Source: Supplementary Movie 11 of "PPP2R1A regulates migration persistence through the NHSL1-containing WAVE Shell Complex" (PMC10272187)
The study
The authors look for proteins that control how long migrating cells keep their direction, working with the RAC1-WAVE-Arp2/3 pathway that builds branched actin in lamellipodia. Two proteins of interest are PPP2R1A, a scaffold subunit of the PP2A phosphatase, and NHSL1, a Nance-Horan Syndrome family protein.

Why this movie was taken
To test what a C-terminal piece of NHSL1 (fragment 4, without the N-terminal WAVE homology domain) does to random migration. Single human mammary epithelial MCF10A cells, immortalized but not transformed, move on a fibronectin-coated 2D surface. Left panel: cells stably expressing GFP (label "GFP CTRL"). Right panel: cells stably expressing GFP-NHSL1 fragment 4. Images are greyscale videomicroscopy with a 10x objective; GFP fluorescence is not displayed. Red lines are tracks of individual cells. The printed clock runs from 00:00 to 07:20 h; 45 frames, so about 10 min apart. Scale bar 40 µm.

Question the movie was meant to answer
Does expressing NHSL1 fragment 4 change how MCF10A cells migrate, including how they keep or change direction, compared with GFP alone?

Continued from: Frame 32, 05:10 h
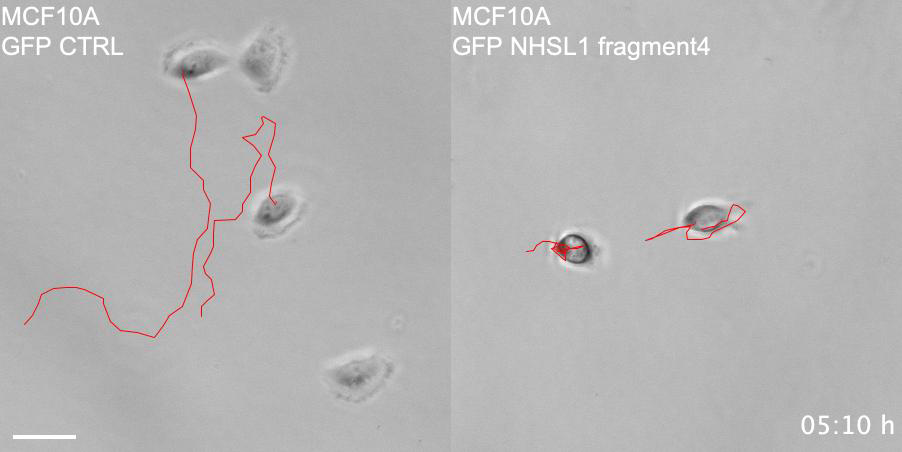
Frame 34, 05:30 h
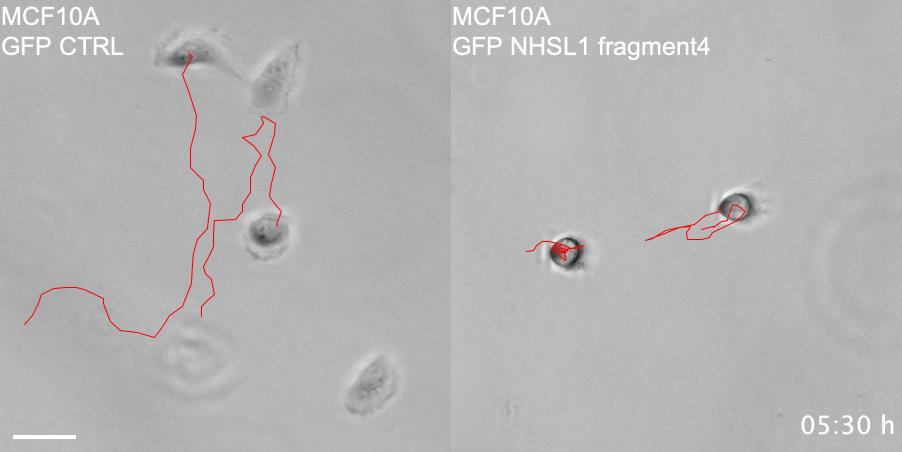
The outer control cell and its neighbour pull their contact into a tether: as they move apart, a thin strand stretches between them. The neighbour supplies most of the separation, crawling about 15 µm away. The outer cell gains under 10 µm, spreading into a broad fan on its free side. Opposing traction probably thins the contact into a tether, whose tension may be slowing the outer cell, although a turning front could do the same. The inner cell rotates its ruffled edge and follows it about 15 µm, becoming rounder. The U-turned cell swings its front and moves about 12 µm.

The right-hand fragment 4 cell continues away from its partner by about 20 µm, mostly before 05:20 and while rounding again, then nearly stops. It has retraced its path to near an earlier turning point, so rounding does not always erase direction; retained fibres may guide it, with contraction pulling the body. Its partner remains an undivided sphere, moving only about 5 µm.

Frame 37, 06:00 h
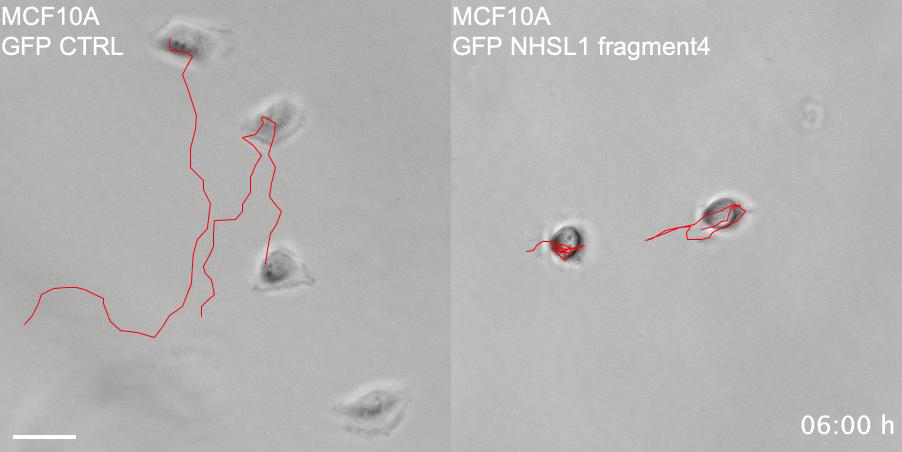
The tether between the outer control cell and its neighbour has given way by 05:40, and the two repolarise differently. The outer cell draws in its broad fan, compacts, shifts sideways away from the neighbour, then respreads and starts back by 06:00. Its path of just over 20 µm leaves it less than 10 µm from where it was. It does not make headway once free, which weakens my idea that tether tension was slowing it; loss of its front fits better. The neighbour builds its ruffled edge on a side away from the outer cell, turns further onto it and moves about 25 µm, mostly after 05:40. The inner cell opens a wide lamellipodium and follows it fairly straight for about 25 µm, while the U-turned cell swings its front and moves about 13 µm.

The right-hand fragment 4 cell flattens into an oval by 05:50, then doubles back again, about 14 µm toward its partner, leaving a thin fibre behind and showing no broad front. Its partner jitters out and back by under 10 µm, still compact and undivided. Repeated reversal and resetting therefore continue, but two cells cannot assign this to the fragment.

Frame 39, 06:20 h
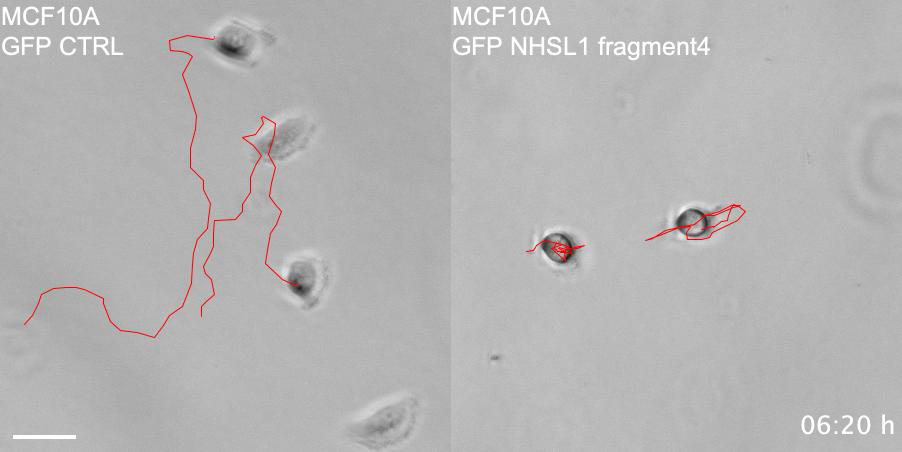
The control cells turn by moving a working lamellipodium to a new side and then following it. The outer cell reverses the sideways heading it had just taken. The edge it rebuilt on the opposite side widens by 06:10, and its body follows about 30 µm by 06:20, so losing its front delayed it only briefly. The inner cell's lower edge gives way to a ruffled crescent on one flank, bending its path by more than 40° while it still gains about 20 µm. Branched actin assembly has probably shifted along the existing front rather than restarted from zero. The neighbour and the U-turned cell each creep about 12 µm, broadside behind ruffled edges.

The right-hand fragment 4 cell continues toward its partner by nearly 20 µm, about half of it by 06:10 while still a flattened oval and half as it shrinks into a sphere, with no broad front at either stage. Contraction onto retained adhesions could explain the second half, but in the first a thin protrusion too faint to resolve is just as possible. Its partner, still spherical and undivided, shifts back and forth by under 10 µm.

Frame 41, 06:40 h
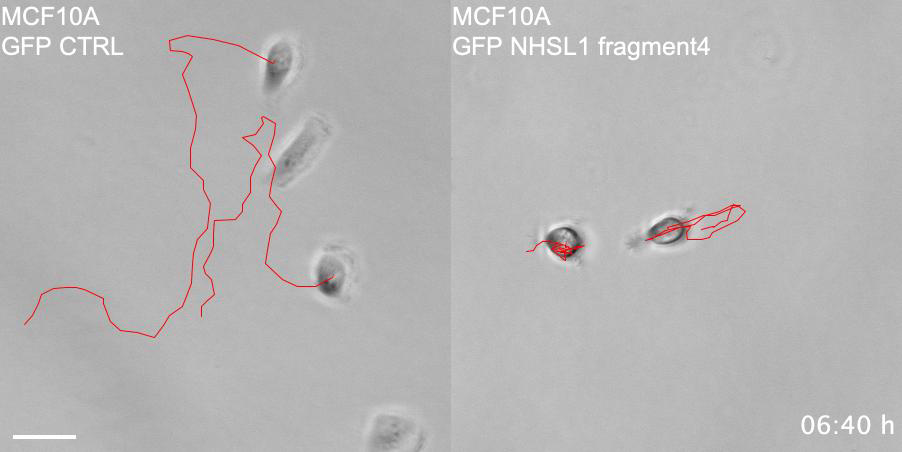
The control cells keep converting a single lamellipodium into sustained travel, even while steering. The outer cell advances about 30 µm and curves gradually without losing its front. Its ruffled edge lies on the far flank while its dark body tapers toward the neighbour; the two remain visibly apart, so contact need not explain this turn. The inner cell carries its ruffled crescent round one flank and follows it about 20 µm, bending again. The neighbour elongates and moves sideways about 13 µm. The U-turned cell is leaving the field, so its front can no longer be judged.

The right-hand fragment 4 cell continues about 17 µm toward its partner, mostly by 06:30, while still compact. It then slows and flattens, and by 06:40 it extends a small ruffled protrusion ahead. Protrusion becoming clear only after most of the movement favours contraction onto existing adhesions, though it may now renew this heading. Its partner shifts under 10 µm but puts out short projections on several sides, so protrusion begins without a dominant front.

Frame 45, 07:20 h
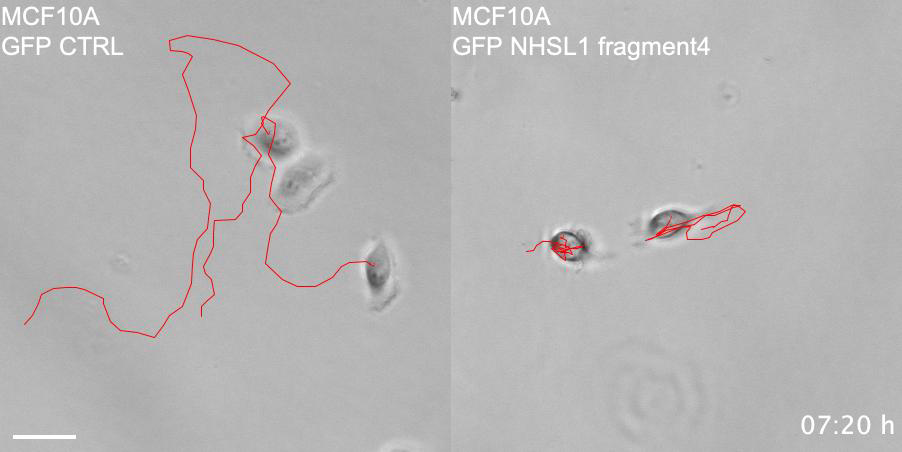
The outer control cell turns sharply by switching its lamellipodium to another side. It carries its curve on for about 12 µm, then bends by roughly 75° and follows a new ruffled edge on the opposite flank toward the neighbour. It covers nearly 50 µm in the 40 min, so the turn costs it little speed. By 07:20 the two cells appear to touch, each ruffling on its free side, which fits contact-biased protrusion. The inner cell follows its crescent for about 30 µm by 07:10, then slows as the edge swings to one end.

The round fragment 4 partner stretches into a two-ended spindle by 07:00–07:10, then collapses by 07:20, still undivided, so competing protrusions again fail to consolidate. The right-hand cell carries its heading only about 7 µm further, rounding by 06:50 despite the protrusion it had put out; it then goes back more than 10 µm by 07:10 and elongates.

Over the movie, controls turn often but travel far behind renewed lamellipodia, whereas fragment 4 cells retrace short paths. This fits poorer directional persistence, but two cells cannot exclude spreading or viability effects, and a decoy mechanism remains untested.

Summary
MCF10A cells crawl by building branched actin, through RAC1, WAVE and Arp2/3, at one edge, then pulling the body after it. They keep direction while that edge is renewed. The controls did this nearly throughout. Two probable daughters snapped their bridge by 01:00, and the tracked cells followed broad ruffled fronts, usually turning by rotating the front around the body (02:10). They sometimes switched sides, and neighbours joined briefly (03:40–03:50; 05:00–05:30). By 07:20 the tracked cells had ended roughly 190 and 115 µm from their starts.

The fragment 4 cells began compact, and the one that had spread rounded up by 01:20. Afterwards they protruded without keeping a dominant front. The right-hand cell stretched into a two-ended spindle (03:30–03:50), released one end (04:00), then shuttled along almost the same line. Its partner stayed mostly round after 03:10 and never visibly divided. Both ended within about 30 µm of their starts, probably because polarity and spreading kept resetting.

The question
Partly. In these examples, fragment 4 cells migrate differently: they explore little, reverse repeatedly and rarely show a broad lamellipodium. Their bodies still moved about 40 µm per hour, against 50–60 in the tracked controls, so lower speed alone does not explain their confinement. Direction is what differs. Between successive 10 min steps, the mean cosine of the turning angle was about 0.7 in the controls but −0.3 and 0.2 in the fragment 4 cells; jitter of a rounded cell's outline would lower it somewhat. The completed tracks at 07:20 show this best; 03:50 and 05:10 show the retraced paths forming.

This fits reduced directional persistence. NHSL1 can take WAVE's place in a WAVE Shell Complex through its N-terminal domain, and that complex supports persistence in single cells (reviewed in PMC13578402). A fragment without that domain could compete for partners, but in melanoma cells losing NHSL1 raised persistence (PMC8478917), so the expected direction was not obvious. Two tracked cells per condition, with no view of expression or WAVE activity, cannot establish a general effect or a decoy mechanism. Net displacement alone misleads: an untracked control here ended about 35 µm from where it was freed, after ranging about 85 µm away, and a GFP control in another movie of the study kept within about 50 µm for over four hours. Contacts also influenced some control turns.

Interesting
First, the right-hand fragment 4 cell retraced one axis, its body often moving before a clear protrusion appeared (04:50, 05:00). Retraction fibres may serve as anchors for contraction. Confidence is moderate for the retracing, low for the cause. Imaging paxillin and myosin, cutting fibres by laser and inhibiting myosin would test this.

Second, the other fragment 4 cell rounded for hours without dividing, yet stretched to two ends around 07:00 before collapsing. A dividing control elsewhere in the study became a bare sphere and cleaved about 30 min later, whereas this cell kept small ruffles, so mitosis is unlikely unless arrested. PPP2R1A-depleted cells in the study's first movie look similarly round and shift their ruffles from side to side. Poor spreading may therefore be part of disturbing this pathway rather than just ill health, but that is a guess from two cells each. DNA and viability markers, adhesion imaging and more cells, sorted by GFP level, would help.

Third, touching controls ruffled on their free sides, then separated (03:50–04:10; a bridge made by 05:00 thinned to a tether at 05:30 and gave way by 05:40). Contact may locally suppress RAC1, as new cadherin contacts do in MDCK cells (PMC3055898). I am moderately confident of the bias, less of the mechanism. A RAC1 biosensor, E-cadherin depletion and comparison with isolated cells would test it.

